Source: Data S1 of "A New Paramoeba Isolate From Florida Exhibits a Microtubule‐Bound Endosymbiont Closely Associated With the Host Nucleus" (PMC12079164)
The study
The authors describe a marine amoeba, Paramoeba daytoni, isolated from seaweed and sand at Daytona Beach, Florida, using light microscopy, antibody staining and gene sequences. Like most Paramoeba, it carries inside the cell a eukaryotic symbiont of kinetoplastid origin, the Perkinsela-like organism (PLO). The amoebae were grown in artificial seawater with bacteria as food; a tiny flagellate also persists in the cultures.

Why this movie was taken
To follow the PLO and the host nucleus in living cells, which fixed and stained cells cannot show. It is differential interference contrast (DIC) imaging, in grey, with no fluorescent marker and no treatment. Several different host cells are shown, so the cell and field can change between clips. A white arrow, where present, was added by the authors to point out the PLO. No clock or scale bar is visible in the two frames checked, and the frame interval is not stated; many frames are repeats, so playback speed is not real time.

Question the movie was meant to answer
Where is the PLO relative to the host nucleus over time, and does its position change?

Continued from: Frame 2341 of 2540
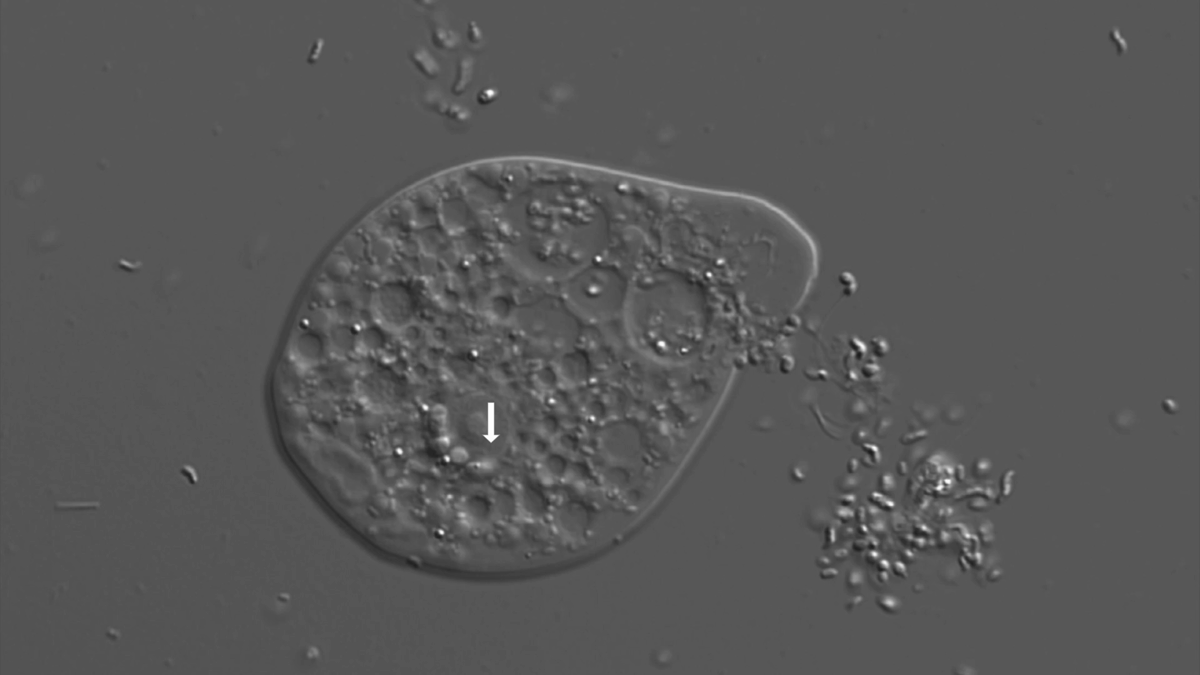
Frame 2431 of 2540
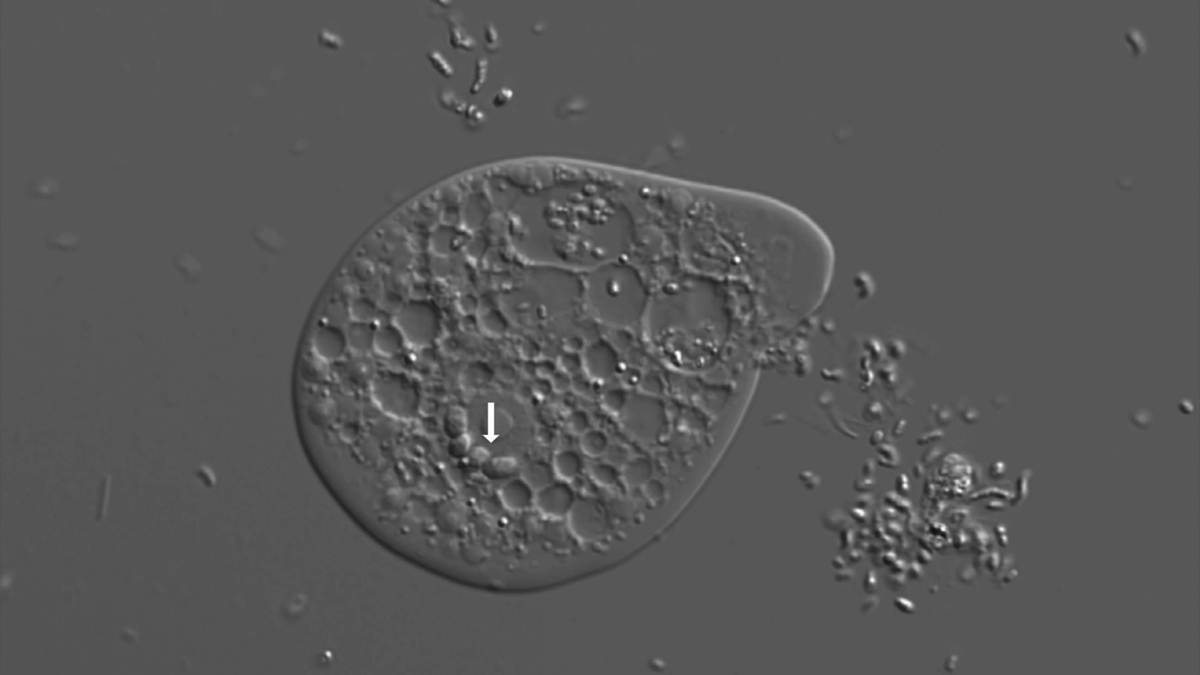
The amoeba stays settled, digesting rather than crawling, and keeps its PLOs at the nucleus, as the same recording plays through its first half again. Lobe, outline and outside bacteria shift together, so this is mostly field drift; the margin opposite the lobe draws in very slightly at most. Early on, focus moves to another depth and then holds, sharpening many vacuole outlines while the pale, elongated compartments near that margin fade. This fits them being at another depth, and the crisper vacuoles need not be new. Inside the food vacuoles, bacteria-like rods and particles change places without leaving, as expected in fluid contents undergoing digestion; no uptake is visible in the notch.

The new depth resolves the row as at least four oval bodies, the one at the arrowed end clearly elongated, around the same side of the nucleus with its faint nucleolus. With drift allowed for, they keep their order and curvature while granules beside them rearrange, and any slight turn of the row around the nucleolus cannot be separated from the focus change. This stretch comes before the small creep along the nuclear edge seen in the first showing, so it neither confirms nor contradicts it. It favours a perinuclear hold, although cytoplasmic flow remains weak.

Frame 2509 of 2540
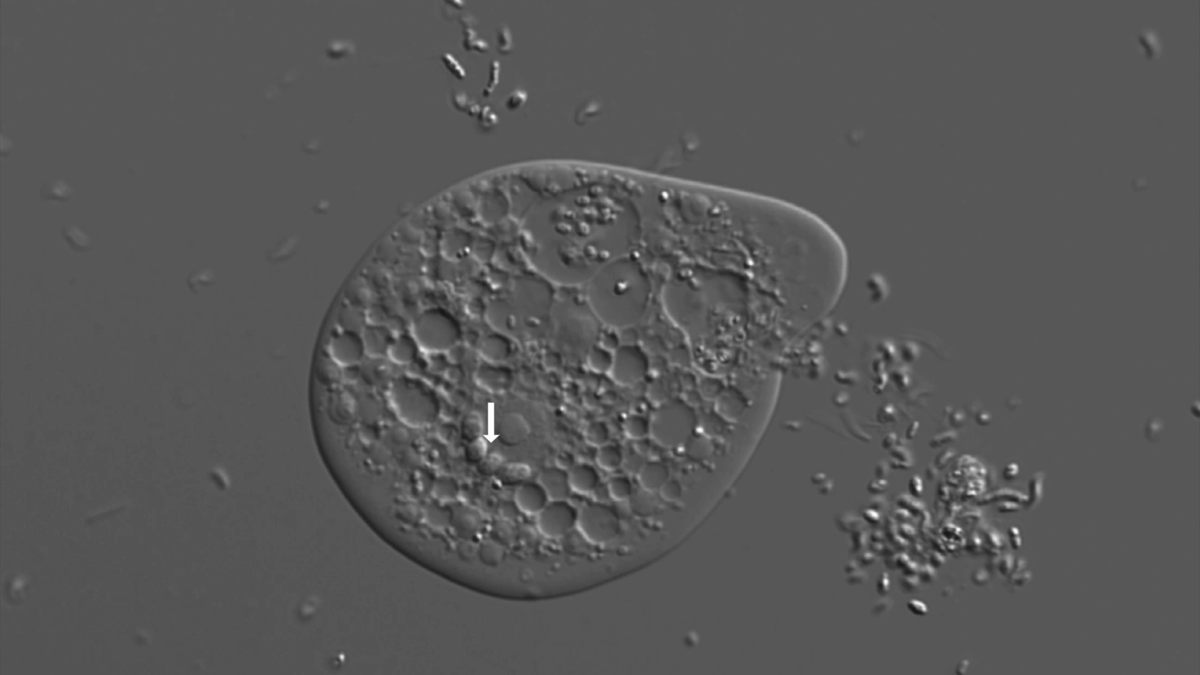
The amoeba stays settled and digesting, and its PLOs remain as a row on the nuclear edge, as the recording repeats its second half. Cell and outside bacteria mostly shift together, so this is again field drift; the bacteria in the notch are not visibly taken up. Inside the food vacuoles, the single refractile particle turns and clustered, bacteria-like particles rearrange without leaving, as in fluid contents. A late change in focal depth softens the wall between large vacuoles and brings up a smooth, pale round patch nearby, so neither fusion nor a new vacuole should be inferred.

The same focus shift shows the nucleolus more clearly inside the pale nucleus. About four PLOs still curve along one side, in the same order, with the end one elongated but not visibly dividing, while loose granules beside them scatter and regroup. Drift aside, the row rocks around the nucleolus by roughly 12 degrees, a third of a PLO length, and comes back, the same small excursion as in the first showing. A row that shifts slightly yet stays on the nuclear edge suggests linked PLOs held there without being locked to one spot. Focus may exaggerate the movement, and without strong flow, crowding by the packed vacuoles could also hold them.

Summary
*Paramoeba daytoni* crawls by extending a clear, probably actin-driven hyaloplasm with dactylopodia and drawing granular cytoplasm in behind, while its PLOs travel inside. No clock is shown, so times are frame numbers. In frames 1–331 the arrowed PLO moved away from a granular body, probably a food vacuole, then came back. In frames 343–835 and 841–1135, cells chose a front and pulled in their rears, carrying a turning, oval PLO with a smooth, round body, probably the nucleolus, beside it for long stretches. In frames 1141–1513 a many-armed cell made its small clear cap the front; two paired bodies, at least one a PLO, and the probable nucleolus turned together through about half a turn. In frames 1519–2143 a strip-shaped cell committed to its vacuole-filled end, carrying two bodies mostly side by side. From about frame 2149 a well-fed, stationary cell kept about four probable PLOs along its nucleus while food-vacuole contents rearranged; no bacterial uptake was visible. This clip runs to about frame 2333 and is then shown again, so later frames are not new observations.

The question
The movie largely shows PLOs staying close to the host nucleus while their position around it changes. In frames 2149–2333 about four follow one side of a clear nucleus, keeping their order; the row rocks along the edge by about 12 degrees and back. In frames 1331–1513 the pair moves about half a turn around the probable nucleolus, the arrowed PLO staying about one diameter away. In frames 841–1135 the PLO goes from the trailing to the leading side of a probable nucleolus, although the switch is hidden. In frames 343–661 a similar body stays against it wherever both are clear. In frames 1519–2143 the nucleus is too faint to be sure. No convincing separation from the nucleus is seen: the body that parted from the PLO in frames 1–331 is probably a food vacuole. Close, mobile association fits best. In earlier work on *Paramoeba*, the symbiont followed the nucleus so faithfully that a physical connection was assumed (PMC5601477); the movie fits this but does not prove a link.

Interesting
1. PLO number seems to differ between cells: one or two in crawlers, about four in the well-fed cell (frames 2149–2333). PLO division may outpace host division, perhaps with feeding. Confidence is moderate for the count, low for the cause, since there is only one such cell. Count PLOs by DNA staining and PLO-specific FISH in fed, starved and dividing cells.

2. PLOs and nucleus appear to behave as one group: the pair and nucleolus turned together (1331–1513), and the row kept its order while nearby granules moved (2149–2333). Adhesion or a shared cytoskeletal pocket could explain this, as could crowding in the stationary cell. Confidence is moderate for staying together, low for mechanism. Use serial-section electron microscopy, and live tracking with a nuclear-envelope marker and actin or microtubule inhibitors, which would also show whether the nucleus rotates or the PLOs roll along it.

3. Flank dactylopodia held nearly still as the body passed, ending beside the rear (661–835, 841–1135, 1837–2143). They may be temporary anchors giving traction. Confidence is fairly high for the behaviour, moderate for adhesion. Test with interference reflection and traction-force microscopy.

